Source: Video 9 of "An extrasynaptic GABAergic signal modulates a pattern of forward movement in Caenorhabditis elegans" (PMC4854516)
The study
The authors ask how the RME neurons, GABA-releasing motor neurons that innervate head muscles, take part in the worm's undulating forward movement. They use laser ablation, mutants, calcium imaging and light control of neurons in moving animals.

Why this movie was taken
It is a test of acute RME activation. One adult carries the light-gated channel channelrhodopsin (ChR2) in its GABA neurons; the GABA interneuron RIS was ablated in the larva. The worm moves in 25–30% dextran between two glass slides, filmed by infrared dark-field, so the body is white on black; no fluorescent reporter is shown. A tracking system aims a blue laser (473 nm) at the head (first 10% of body length). A shade marks the targeted head region and a circle the tail; the head points upper-left at the start. 'DLP ON' at upper left means laser on: two cycles, stated as 4–15 s and 25–36 s. The shade can appear without that label. The lower-right number appears to be a frame counter. No scale bar.

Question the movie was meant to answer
Does activating RME change how a moving worm bends its head, and what happens when the light goes off?

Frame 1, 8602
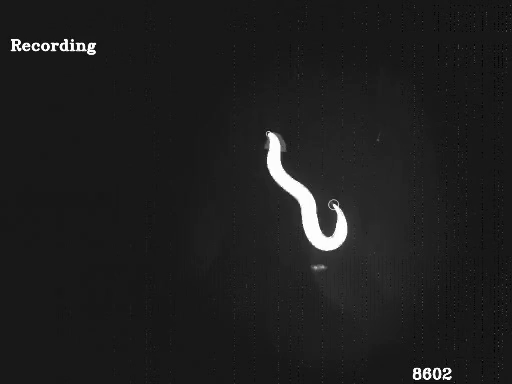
This adult worm moves by passing dorsoventral bends from head to tail. Cholinergic motor neurons contract muscle on one side while, along the trunk, GABA-releasing D-type neurons relax the opposite side; viscous dextran gives the bends something to push against. The head leads the wave, and its muscles receive GABA from four RME neurons around the nerve ring. In earlier ablation work, worms without RME swung their heads too far, so RME probably limits head bending.

The experiment tests this by acutely depolarising RME through ChR2. Because all GABA neurons may carry the channel, light is confined to the first 10% of the body, sparing most D-type neurons. RIS, another head GABA neuron whose activation can halt locomotion, has been ablated. AVL also lies in the head and remains a possible contributor. If RME restrains bending, light should flatten the head swing and its removal should restore it.

The worm is now at baseline: the head is targeted, but no "DLP ON" label shows. Its muscles hold alternating bends along the body, shallow at the neck and deepest near the tail, which hooks back sharply, while the head tip curves gently to one side. A single posture cannot reveal direction, speed or the amplitude of the head swing.

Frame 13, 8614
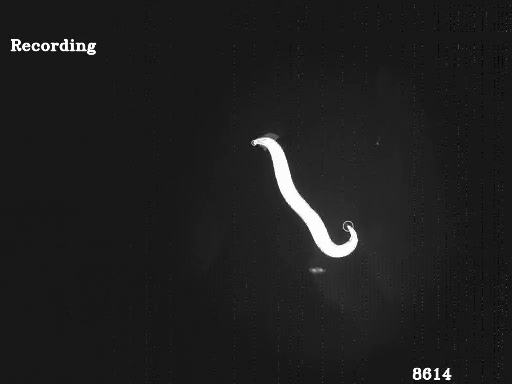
The worm is running a forward wave and making an ordinary head swing with RME under its own control, since no "DLP ON" label appears. The head bends steadily further toward one side, from a gentle curve into a sharp turn just behind the nose. Excitatory head motor neurons, probably the cholinergic SMD and RMD classes, are likely driving the muscles on the inner side. Dorsal and ventral cannot be told apart here.

Behind the head, the neck bend moves rearward along the body, and the tail hook shortens as the tail tip draws around it. Both fit a head-to-tail wave, answering the direction question left by the single posture. The wave advances by about an eighth of the body length, yet the body as a whole makes no headway against a nearby speck. The bends therefore slide back through the dextran, and for this moment the thrust is almost entirely lost as slip.

The midbody bends become shallower without light, so later trunk flattening alone would not demonstrate an RME effect. The deep, unstimulated head bend is the better reference.

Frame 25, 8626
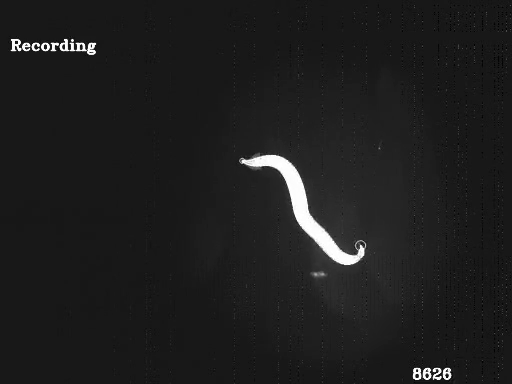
The worm completes one head swing and starts the next, still without "DLP ON". The head first curls further until the nose points back toward the bend's inner side, then unbends until the head is nearly straight, with a slight opposite curve at the nose. Muscle on the inner side is probably relaxing as the opposing head motor neurons take over. RME may help limit or end the bend, but outlines cannot separate its GABA release from the head circuit's own alternation.

The bend does not vanish: it passes from the head into the neck and becomes broader, as expected when trunk motor neurons relay the wave rearward. The opposite midbody bend also travels back and deepens again, so trunk amplitude varies on its own. The tail hook keeps shortening and slipping backward through the dextran.

The peak just passed, deeper than the earlier bend, is now the better baseline: in this swing, the unstimulated head both bends strongly and unbends promptly.

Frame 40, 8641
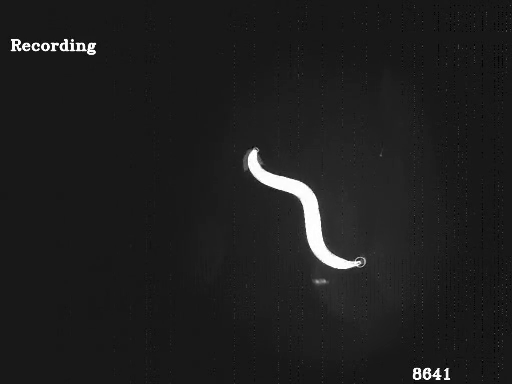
The worm drives its head into the opposite half of the swing, still without "DLP ON". The nearly straight head turns progressively toward the other side until the nose stands about 70° from the neck, with no visible stall. This supports the earlier reading that the slight counter-curve at the nose was the start of a new swing. The opposing head motor neurons have probably taken over, while RME, whose activity is not visible here, may help set how far the bend goes. It has not clearly peaked, so its amplitude cannot yet be compared with the previous one.

The earlier head bend now sits behind the neck, and the midbody bend deepens as it moves rearward. The tail hook runs off the end, and the trailing bend takes its place. The worm has begun to gain ground past nearby specks, but only about a fifth as fast as its bends travel down the body, so most of the wave is still lost as slip. Unstimulated head muscles thus bend strongly both ways.

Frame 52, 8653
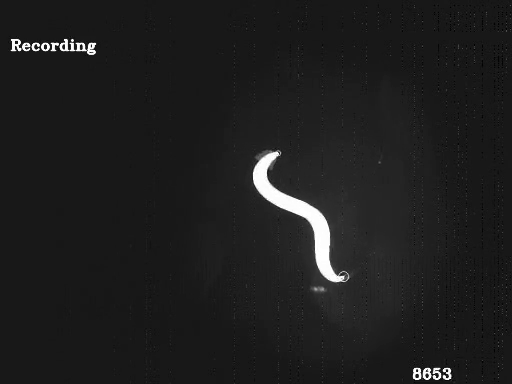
The worm is finishing the same half of its head swing, still without "DLP ON", but the head does not bend at a steady rate. The nose first turns a little further, then the head tip partly straightens as the bend shifts toward the neck. Finally the tip curls again, sharply and to the same side, leaving the head and neck more bent than before. The head motor neurons driving this side were probably briefly less active and then recruited again; a small foraging-type nose movement, perhaps through RMD, could also have been superimposed. RME may contribute, but its activity cannot be read from posture.

The midbody bend continues rearward and the trailing bend shortens into a small hook at the tail, so propagation goes on despite the hesitation at the head. For the test, this means a brief straightening of the nose under light would be weak evidence of RME action; the flattening must last through whole swings.

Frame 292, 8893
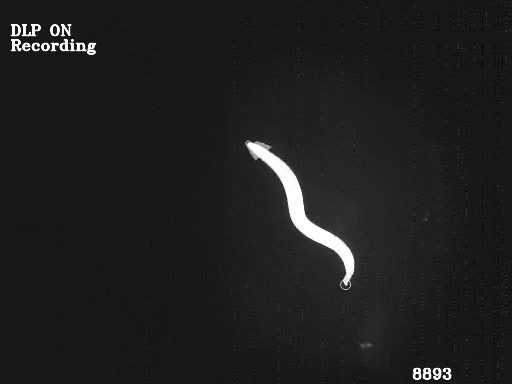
The worm straightens its head soon after blue light comes on and then makes irregular, mostly shallow swings, as expected if ChR2 drives RME to restrain the head. "DLP ON" appears at about clock 8728, while the head is already unbending; by about 8746, roughly 0.6 s later at about 30 frames per second, it is straight, and the opposite half-swing is missing. Later half-swings range from almost none to about 60°, against 72–86° before light. In the latest swing the head bends about 60° one way but only 26° the other, so the brake is strong but uneven.

Depolarised RME probably releases GABA onto head muscles, where it would reduce excitability. It may also dampen excitatory head motor neurons such as SMD. In other work, a brief direct block of head muscles straightens the head over a similar few tenths of a second [PMC8560089]. The head rhythm survives, so the brake limits bend depth without lasting paralysis.

The trunk still relays each bend rearward, at least as fast as before, and the worm gains ground without reversing. Bends now recur about every 48 frames instead of 66. This argues against general relaxation or an arrest of locomotion. AVL and the worm's own response to blue light remain alternatives; recovery is still untested.

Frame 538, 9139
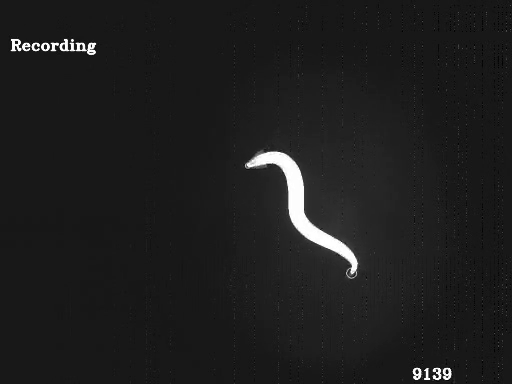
The worm has recovered deep head swings now that "DLP ON" is gone, so the flattening under light was reversible. The label disappears at about clock 9055. The next two half-swings reach only about 60°, much like the last ones under light, and the following pair reach about 80° on each side, close to the swings before light. The nose then stands nearly at a right angle to the neck, first one way and then the other, and each bend broadens into a deep curve. Full depth thus returns within about one and a half swings, or 2 s.

The brake had already loosened before light ended: late lit half-swings averaged about 53°, against about 34° in the first third. ChR2 desensitises under continued light in other work [PMC5794093], so RME drive may have been fading. Once ChR2 closes, RME probably releases less GABA, and head muscles, and perhaps SMD, would regain excitability.

The bends still travel rearward through the trunk, so forward propagation continues as head amplitude changes. Recovery weakens the case for spontaneous drift, fatigue or lasting light damage, but AVL and a transient blue-light response remain possible.

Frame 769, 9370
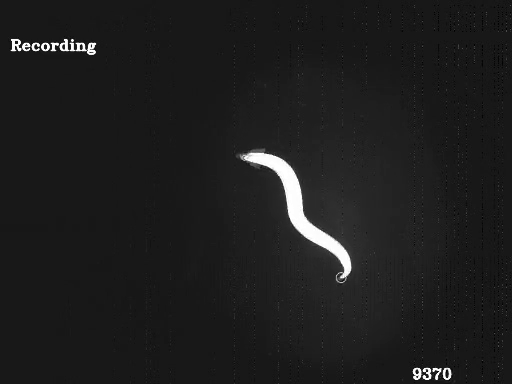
The worm keeps swinging its head fully both ways about 10 s after the light ended, with no "DLP ON" in these frames, so recovery is more than a brief rebound. In this swing the nose turns through straight to one side, reaches about 77° from the neck, then unbends and curves back about 57° the other way. RME is therefore probably back under its own control, leaving excitatory head motor neurons able to drive either side.

Unstimulated depth varies from one half-swing to the next. Across the whole interval since light ended the half-swings range from 57° to 86° and average about 67°, with no downward trend, so fatigue is not needed to explain a shallower one. The average under the first light was about 41°, so the contrast with light is larger than this natural scatter.

Each head bend still passes down the trunk to the tail, and bends still recur every 45–50 frames, the faster tempo first seen under light. Head depth has thus recovered while tempo has not gone back. A second light should be judged against the average of these swings, not the deepest one.

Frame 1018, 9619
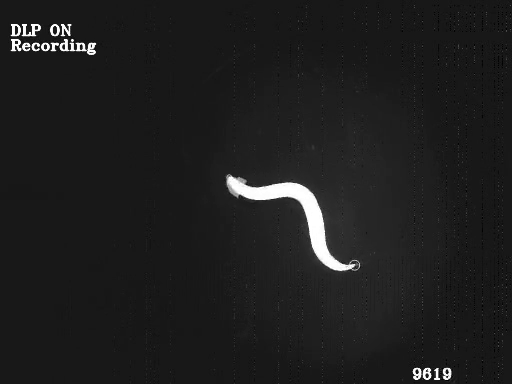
The worm's head is still restrained in this second light period, but unevenly, so that deep swings break through. "DLP ON" returned at about clock 9376, and half-swings since then have averaged roughly 50°, against about 67° in the preceding unlit interval. Twice the head unbent only to straight and a half-swing to one side was missing, as also happened at the first light onset. Between these failures the same side made a bend of nearly 80°. In the latest swing, just after the second failure, the head unbends from a moderate curve and the nose turns quickly the other way to about 70° from the neck, as deep as an ordinary unlit bend. That bend broadens behind the head before the nose begins curving back.

Such alternation suggests that RME lowers the chance or depth of a bend without setting a fixed limit. Excitatory drive from SMD or RMD could overcome the GABA in some cycles. Partial ChR2 desensitisation or depleted GABA release may make this easier; none can be seen here.

Bends still travel to the tail at their unlit speed, so light still does not arrest forward propagation. The second light therefore repeats the flattening on average, probably more weakly than the first.

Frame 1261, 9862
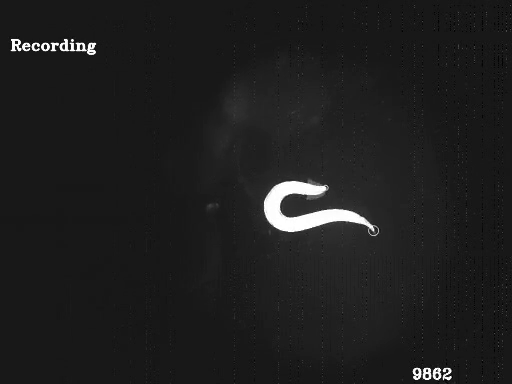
The worm almost stops passing bends along its trunk while its head makes the deepest turn so far, with "DLP ON" gone since about clock 9712. The first unlit half-swings regained 84–89° on both sides at once, so RME activation leaves no lasting restraint. With ChR2 closed, RME is probably no longer strongly depolarised, letting SMD and RMD drive the head muscles more fully.

The later deep bend is a different event. A gentle head curve of about 50° straightens, and the nose turns the other way until it points back toward the trunk, about 130° from the neck. Meanwhile, between about 9801 and 9841, the trunk holds its shallow bends almost in place and the body gains no ground: the wave moves at roughly a seventh of its earlier speed. The tip then uncurls as the bend moves behind the neck, broadens into a near hairpin and starts the trunk wave again.

This pairing of a pause with a one-sided bend fits a spontaneous steering turn better than simple release from RME, which had already occurred. Rebound excitation cannot be excluded. RIS, which in other work slows or stops locomotion [PMC6736843], was ablated, so another circuit probably produced the pause. No reversal is evident.

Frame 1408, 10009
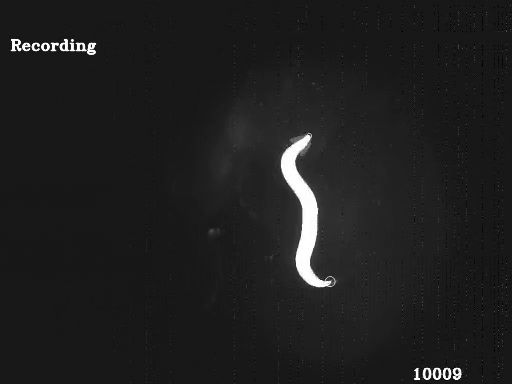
The worm undulates forward again, but slowly, still without "DLP ON", and its head bends strongly both ways. The nose first curls to one side until it stands slightly past a right angle to the neck. It then unbends through straight and turns about 85° the other way, before the tip eases slightly as that bend shifts into the neck. Either set of head muscles can thus contract fully, probably because RME is no longer strongly depolarised.

The near hairpin has not returned, and the body axis has swung by roughly 60° to a new heading. That deep bend was therefore probably a steering turn, and makes a poor measure of release from RME. The present swings are deeper than any made under the second light, and deeper than most unlit swings between the two lights.

The trunk has not regained its earlier pace. Bends travel at about a quarter of their former speed, and head bends now recur about every 70 frames instead of 48. The first head bend reaches the midbody and flattens there, while the remnant of the hairpin lingers in the posterior body before shortening into a tail hook. A slow cycle may give the head muscles longer to bend, so part of this depth could come from tempo and not from RME.

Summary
The worm moves forward by generating alternating bends at the head and relaying them to the tail. Excitatory head motor neurons, probably SMD and RMD, drive the muscles, while GABA from RME is thought to restrain bend depth. Before light (clock 8602–8725), the head bent 72–86° each way, and bends travelled rearward with heavy slip. During the first light (about 8728–9053), the head straightened within roughly 0.6 s, missed half-swings, and averaged about 41°, loosening to 53° in the last third. After light, swings of about 80° returned within about 2 s and averaged 67° until the second light. During the second light (about 9376–9710), half-swings averaged 51°, with two missing and one near 80°. Afterwards the first swings reached 84–89°. The trunk wave then slowed and nearly stalled (9801–9841) while the head made a near-hairpin turn; strong but slow undulation followed on a new heading. RME activity and GABA release were never visible; they are inferred from posture.

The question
Yes for this animal, as an average effect. Head bends were shallower in both light periods and deepened again after each: overall head angle (root mean square) was about 58° before light, 31° in the first light, 51° between, 39° in the second and 63° just after. The effect is probably weaker in the second period, and single swings can mislead, because deep bends break through. The head was already unbending at first light onset, so the 0.6 s delay is approximate. The late near-hairpin is a poor measure of release, because it came after full swings had returned and accompanied a pause and a change of heading. In a companion movie of this study, green light silencing RME through Arch deepened head bends instead, so lighting the head does not by itself flatten it. One animal, without a no-retinal or no-ChR2 control under blue light, still cannot exclude AVL or blue-light sensing.

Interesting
1. The worm's bending tempo rises at first light onset and does not return with head depth. Bends recur every 66 frames before light (about 2.2 s), then every 45–50 frames through both lights and the interval between, and slow to about 60–75 frames after the second. Inhibiting anterior muscles can raise tail frequency [PMC5780042], but the persistence between lights suggests arousal or a change of state. Confidence is high for the change, low for the cause. Track head-bend frequency with and without ChR2, and in *lite-1* mutants.

2. The trunk is spared when the head is flattened. Under the first light, head curvature falls by about 40% relative to the following unlit interval, but midbody and tail curvature are unchanged. Trunk circuits may restore amplitude themselves; trunk motor circuits can generate rhythm without the head [PMC5780042]. Confidence is moderate. Activate RME while inhibiting B-type motor neurons in the trunk.

3. The brake fails or succeeds swing by swing. Four half-swings vanish under light, all to the same side, and none vanish without it. This could reflect unequal RME drive, ChR2 desensitisation or chance. Confidence is low to moderate. Repeat pulses timed to known head phases while imaging RME and SMD calcium with a red indicator.

